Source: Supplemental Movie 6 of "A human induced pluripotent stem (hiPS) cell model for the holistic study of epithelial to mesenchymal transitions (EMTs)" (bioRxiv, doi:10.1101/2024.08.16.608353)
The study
The authors induce EMT in human iPS cells (WTC-11 line) with the GSK3β inhibitor CHIR99021, which activates the Wnt pathway, and film it live from different starting culture geometries: flat 2D colonies on two substrates, and 3D lumenoids (hollow, single-layered spheres whose cells have their apical sides facing a central lumen).

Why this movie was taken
It is the 3D lumenoid example in a set of three faster recordings, one per culture condition, made to look at the apical side of the cells. The cells express mEGFP-tagged ZO-1, a tight-junction protein that marks tight junctions and outlines apical faces. Single panel: a spinning-disk confocal maximum projection of two Z-slices, denoised, in pseudo-colour for ZO-1 intensity (dark blue/purple low, orange to yellow-white high). One image every 3 min; the printed clock is hh:mm after EMT induction, from 21:00 to 21:36. Scale bar 10 µm.

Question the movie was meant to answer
What do the cells' apical faces, as outlined by ZO-1, do over this period after EMT induction in a lumenoid?

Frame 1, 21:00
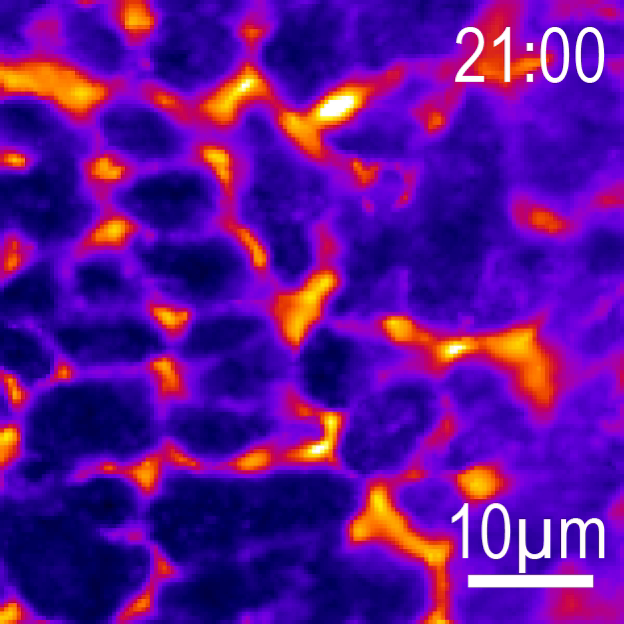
The system is a lumenoid, a hollow sphere one cell thick made of human iPS cells, each with its apical side facing the lumen. Just below that surface, ZO-1 links the tight-junction strands to the actin cortex. In a settled epithelium it forms a thin, continuous belt around each cell, so mEGFP-ZO-1 traces the apical faces and the junctions that seal the sheet. CHIR99021 blocks GSK3β, which stabilises β-catenin and drives Wnt-dependent EMT. The movie asks what these apical faces do 21 h into that programme, as cells probably approach giving up their epithelial organisation.

At this point the cells are still joined, but ZO-1 is unevenly distributed. It is concentrated in patches about 2–5 µm long, many where several cells meet, while faint lines of signal along the contacts between them surround dark areas roughly 5–10 µm across. The patches could be very small apical faces, with the dark areas being cell bodies, or junctional ZO-1 gathered at the corners of larger faces. A single frame cannot separate these. The outlines are less distinct on one side of the field, perhaps because the curved wall leaves the two projected slices there. Whether faces are shrinking, and whether EMT caused this pattern, needs later frames and an uninduced comparison.

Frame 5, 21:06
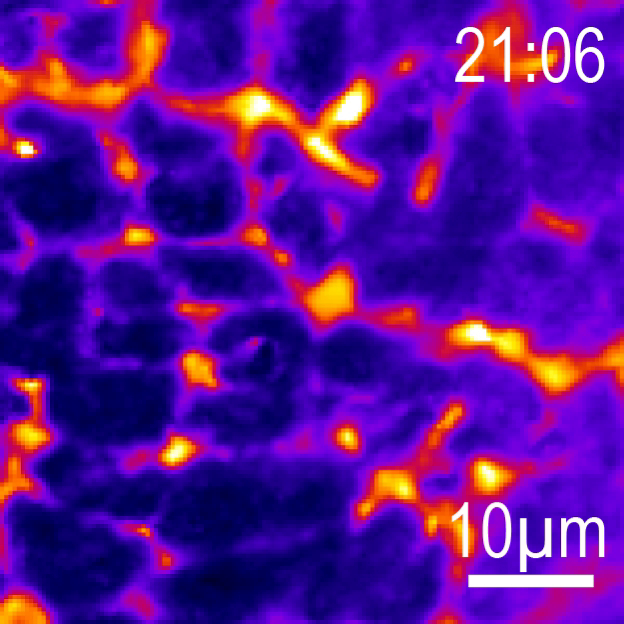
The junctional network is being remodelled within minutes, and it isn't simply dissolving. Along one long contact in the dark-celled region, ZO-1 still forms a nearly continuous line at 21:03, but by 21:06 it is mostly reduced to two separate foci. Elsewhere ZO-1 draws together: a V-shaped patch where several cells meet becomes a compact polygon, and the chain of patches beside it straightens into a band that persists. Many of these structures also move about 2 µm, less near the upper bright patches, so the sheet is probably deforming as well as drifting.

Actomyosin pulling on ZO-1-rich junctions could narrow contacts and gather protein at their ends. The V closing up would fit a small apical face shrinking, but merging junctional strands would look the same. Because the wall is curved, movement out of the two projected slices could also explain the broken line, so I wouldn't call it junction loss yet.

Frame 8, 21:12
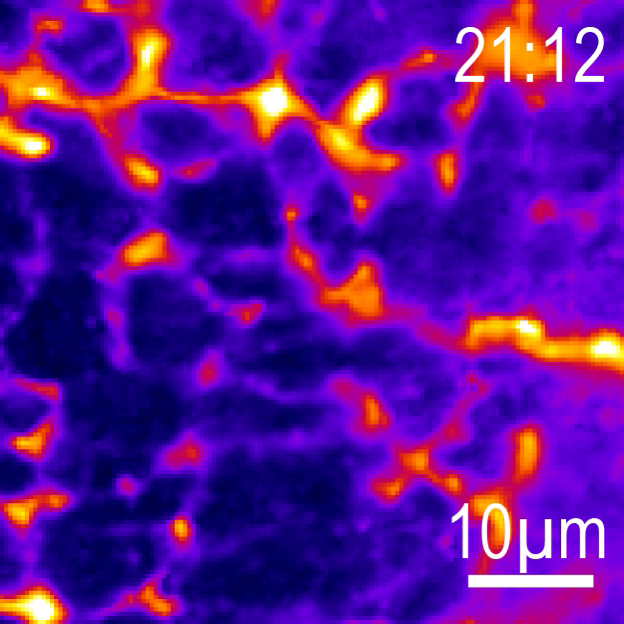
The apical network is still joined, but its faces are beginning to change size at one another's expense. Three faces lie stacked below the upper junction. The lowest narrows from about 5.5 to 4 µm and from roughly 50 to 35 µm² by 21:12. The middle face widens from about 60 to 95 µm², and the top one stays near 60. A shift in focus should affect all three alike, so apical constriction beside a yielding neighbour is the better reading. Just beyond them, the faint border between two other small faces is lost by 21:09.

Other borders only fluctuate. The long contact that had broken into two foci carries a line again at 21:09 and is broken once more by 21:12. The V-shaped patch reopens from a polygon into a dimmer, branched shape, so its closure was temporary.

The upper junction becomes a thin, straight line between bright nodes. This fits actomyosin tension, which is not measured here. Fading corner foci may be losing ZO-1 or leaving the slices on this curved wall.

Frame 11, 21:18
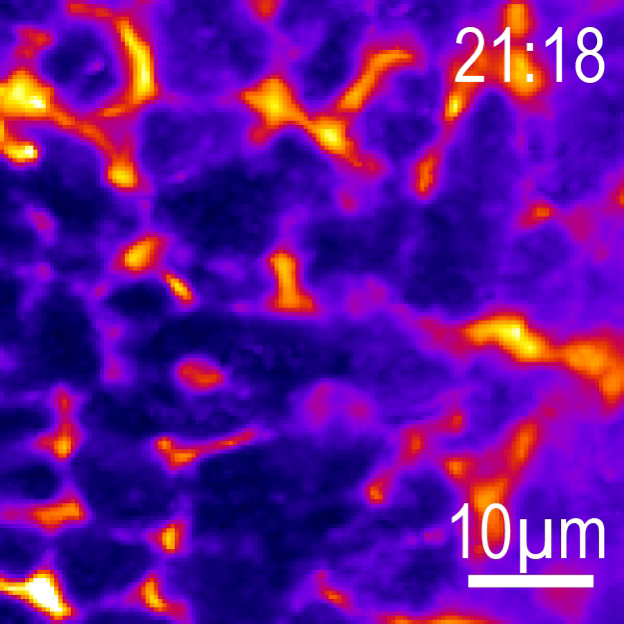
One apical face is closing while the network around it stays joined. The lowest of the three stacked faces is a slit about 3 µm high by 21:15, and by 21:18 only a dim remnant is left, with a bright ZO-1 streak at one end and a short bar thickening at the other. The middle face reaches about 110 µm², roughly twice its size at 21:00, while the top one stays at 50–65 µm². Opposite changes in neighbours make defocus an incomplete explanation. Asynchronous apical constriction of neighbouring cells precedes ingression in the mouse primitive streak (PMC10171865), but no cell is seen leaving the wall here.

The straight upper junction fades by 21:15 and stays faint, yet its end nodes barely separate. A taut junction that snapped should recoil, so gradual ZO-1 loss or a slip out of the slices fits better.

Elsewhere, one focus branches and then becomes an oval about 4 µm long, and a focus and streak join into a strand about 8 µm long. The small outlined face at the upper edge stays about 5 µm wide, so constriction is selective.

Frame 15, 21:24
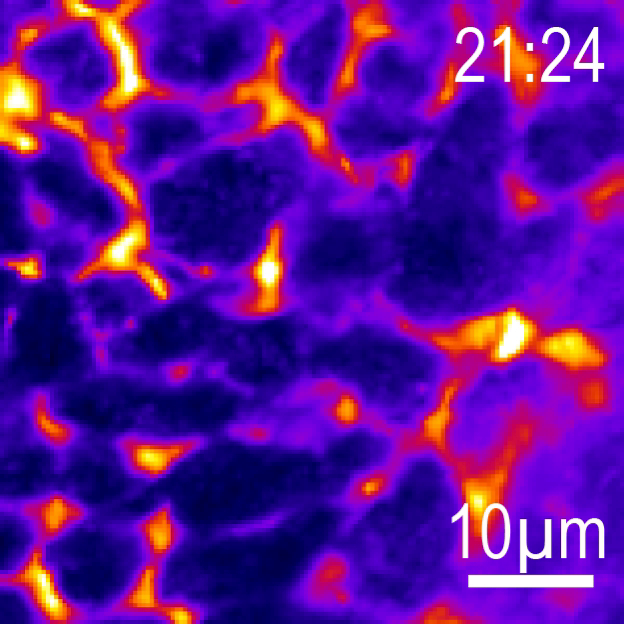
Junctions reconnect around the place where the small face closed, which argues against steady disassembly. By 21:21 the slit has lost its own outline. The corner patch at one end has merged with the short streak beside it, and by 21:24 they form a bright three-armed node, joined to the patch above by a continuous ZO-1 strand about 5–6 µm long. The enlarged middle face now spans about 13 µm and 135 µm², bordered by thin new lines from that node. Its neighbours have probably sealed across the closed face, although a slit too narrow to resolve may remain.

Arms radiating between dark areas favour ZO-1 collected at cell corners, with at least some dark areas being whole apical faces. On the opposite side, the beaded band separates into two pieces by 21:21, while scattered foci link into a branched junction below it. The upper junction regains part of its line. Several outlines sharpen together, so part of this recovery could be movement into the slices.

The isolated oval stretches, then shrinks to a dim focus, and the 8 µm strand draws into a compact triangle. The outlined upper face keeps its width.

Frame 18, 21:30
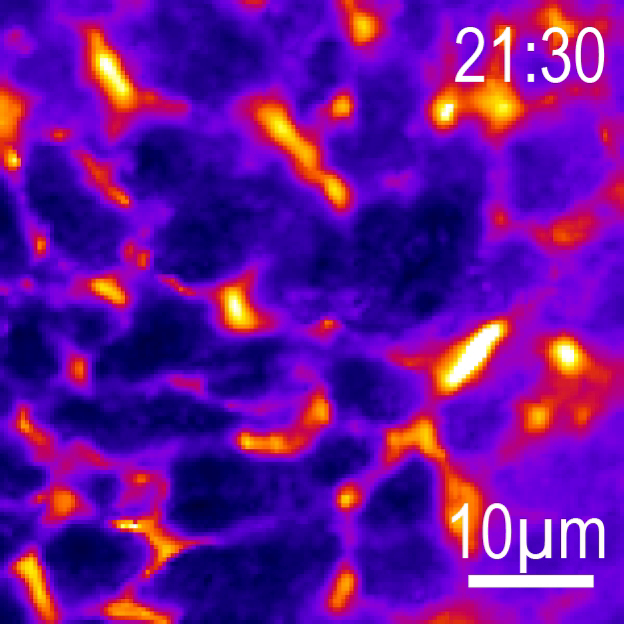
The apical network keeps turning over, and a second face now narrows. It lies among the dark cells, just above the face in the lower corner. It covers about 47 µm² at 21:27, when the compact ZO-1 triangle has spread into a branched strand along its edge. By 21:30 the outline is a faint loop of about 30 µm² and ZO-1 signal rises inside it, as expected if the apical surface is contracting into its own junctions. A small tilt of the wall could add to this, but the lower-corner face beside it stays about 7 µm wide inside its junctions.

The connections gained by 21:24 don't all last. The three-armed node becomes a short bar, and its strand to the patch above breaks into pieces. The upper junction fades again.

Other junctions gain ZO-1. A lone focus and the faint streak beside it become a bright, bent bar, and the brightest patch lengthens from about 5.5 to 7.5 µm as it narrows. Local actomyosin contraction and ZO-1 exchange could do both. The outlined upper face loses its edges along with its neighbours, more likely because that region left the slices.

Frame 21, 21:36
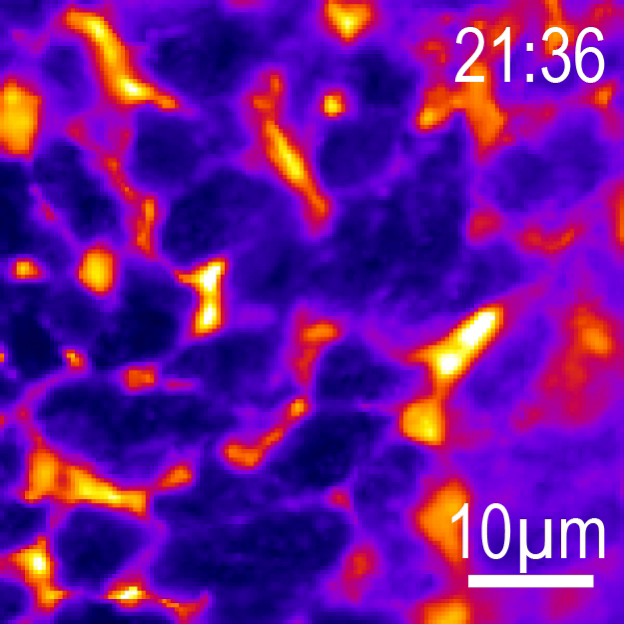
The apical network ends the recording still joined, with another small face apparently closed. The loop above the lower-corner face loses its separate outline. A patch and node replace it at 21:33, and by 21:36 a continuous ZO-1 wedge about 9 µm long lies where its junctions met. Closure of the face would gather ZO-1 this way, although losing the loop's upper border, so that it opens into the next face, would look similar. The lower-corner face beneath stays about 7 µm wide.

The enlarged middle face also reverses. A faint new border appears along one side by 21:33, leaving it about 8–9 µm wide and 75 µm², against nearly 130 µm² at 21:30. It may have contracted, or a neighbour's border may have come into the slices.

The bar beside that face regrows arms, then brightens at both ends, while the bar left by the three-armed node rounds into a compact focus. The bent bar thins into a strand, and the branched junction below the brightest bar condenses. Foci on the less distinct side blur into haze, probably from defocus.

Linking these face changes to EMT needs uninduced lumenoids.

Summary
A lumenoid is a sheet of cells sealed at their apical sides by tight junctions. ZO-1 links these junctions to the actin cortex, so local pulling or protein exchange can reshape its pattern. From 21:00, ZO-1 sits in patches joined by faint lines around dark areas, probably apical faces. Between 21:06 and 21:21, one face narrows from about 50 µm² to a slit and loses its outline, while the face beside it grows from about 60 to over 100 µm² and the next one stays near 60. Junctions then reconnect, forming a three-armed node by 21:24. A second small face shrinks from about 47 to 30 µm² between 21:27 and 21:30, fills with ZO-1 signal, and is replaced by a continuous wedge by 21:36. The enlarged face is outlined at about 75 µm² by then. Other borders break, re-form, thicken and thin within minutes, without one-way disassembly. Actomyosin contraction and ZO-1 turnover probably contribute, but neither was measured. Movement of the curved wall through two slices may explain some losses and recoveries, especially where whole regions blur or sharpen together.

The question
The apical faces behave individually. Two small ones narrow over about 6–15 minutes and lose their outlines, leaving concentrated ZO-1. One neighbour expands before its outline is redrawn smaller, and others, such as the lower-corner face about 7 µm wide, hold their size. This fits apical closure of scattered cells while the surrounding junctions stay joined. In the mouse primitive streak, ZO-1-outlined faces of 20–80 µm² likewise constrict in pulses and out of step with neighbours as cells ingress, over 25–90 minutes (PMC10171865). The reading depends on the dark areas being apical faces. Their shared thin borders and bright corners support this, and the flat-colony recording on the other substrate shows the same pattern. With two slices and no membrane or apical marker, closure cannot be fully separated from a border fading or leaving the slices, and no cell is seen leaving the sheet. Without an uninduced control, the behaviour cannot be attributed to EMT.

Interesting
First, neighbouring faces change in opposite directions: one closes while the one beside it doubles (21:06 to 21:18). The closing cell may be contracting and stretching its neighbour, or the neighbour may be spreading into released space. I am fairly confident in the size changes, less so in the cause. Full-depth imaging with a membrane marker and labelled myosin, plus myosin inhibition, would separate these.

Second, ZO-1 accumulations form and disperse within 3–6 minutes, and the wedge appears where a small face had been. They could be remnants of closed faces or junctional protein gathering at corners. Confidence is moderate. Following single accumulations with an apical-membrane marker, with ZO-1 photobleaching recovery, would test it.

Third, the less distinct side has a higher diffuse signal, and its foci blur into haze by 21:36. ZO-1 could be leaving junctions for the cytoplasm, but curvature and defocus are likelier. Confidence in a biological cause is low. Complete Z-stacks and a constant membrane marker, compared with uninduced lumenoids, would decide.

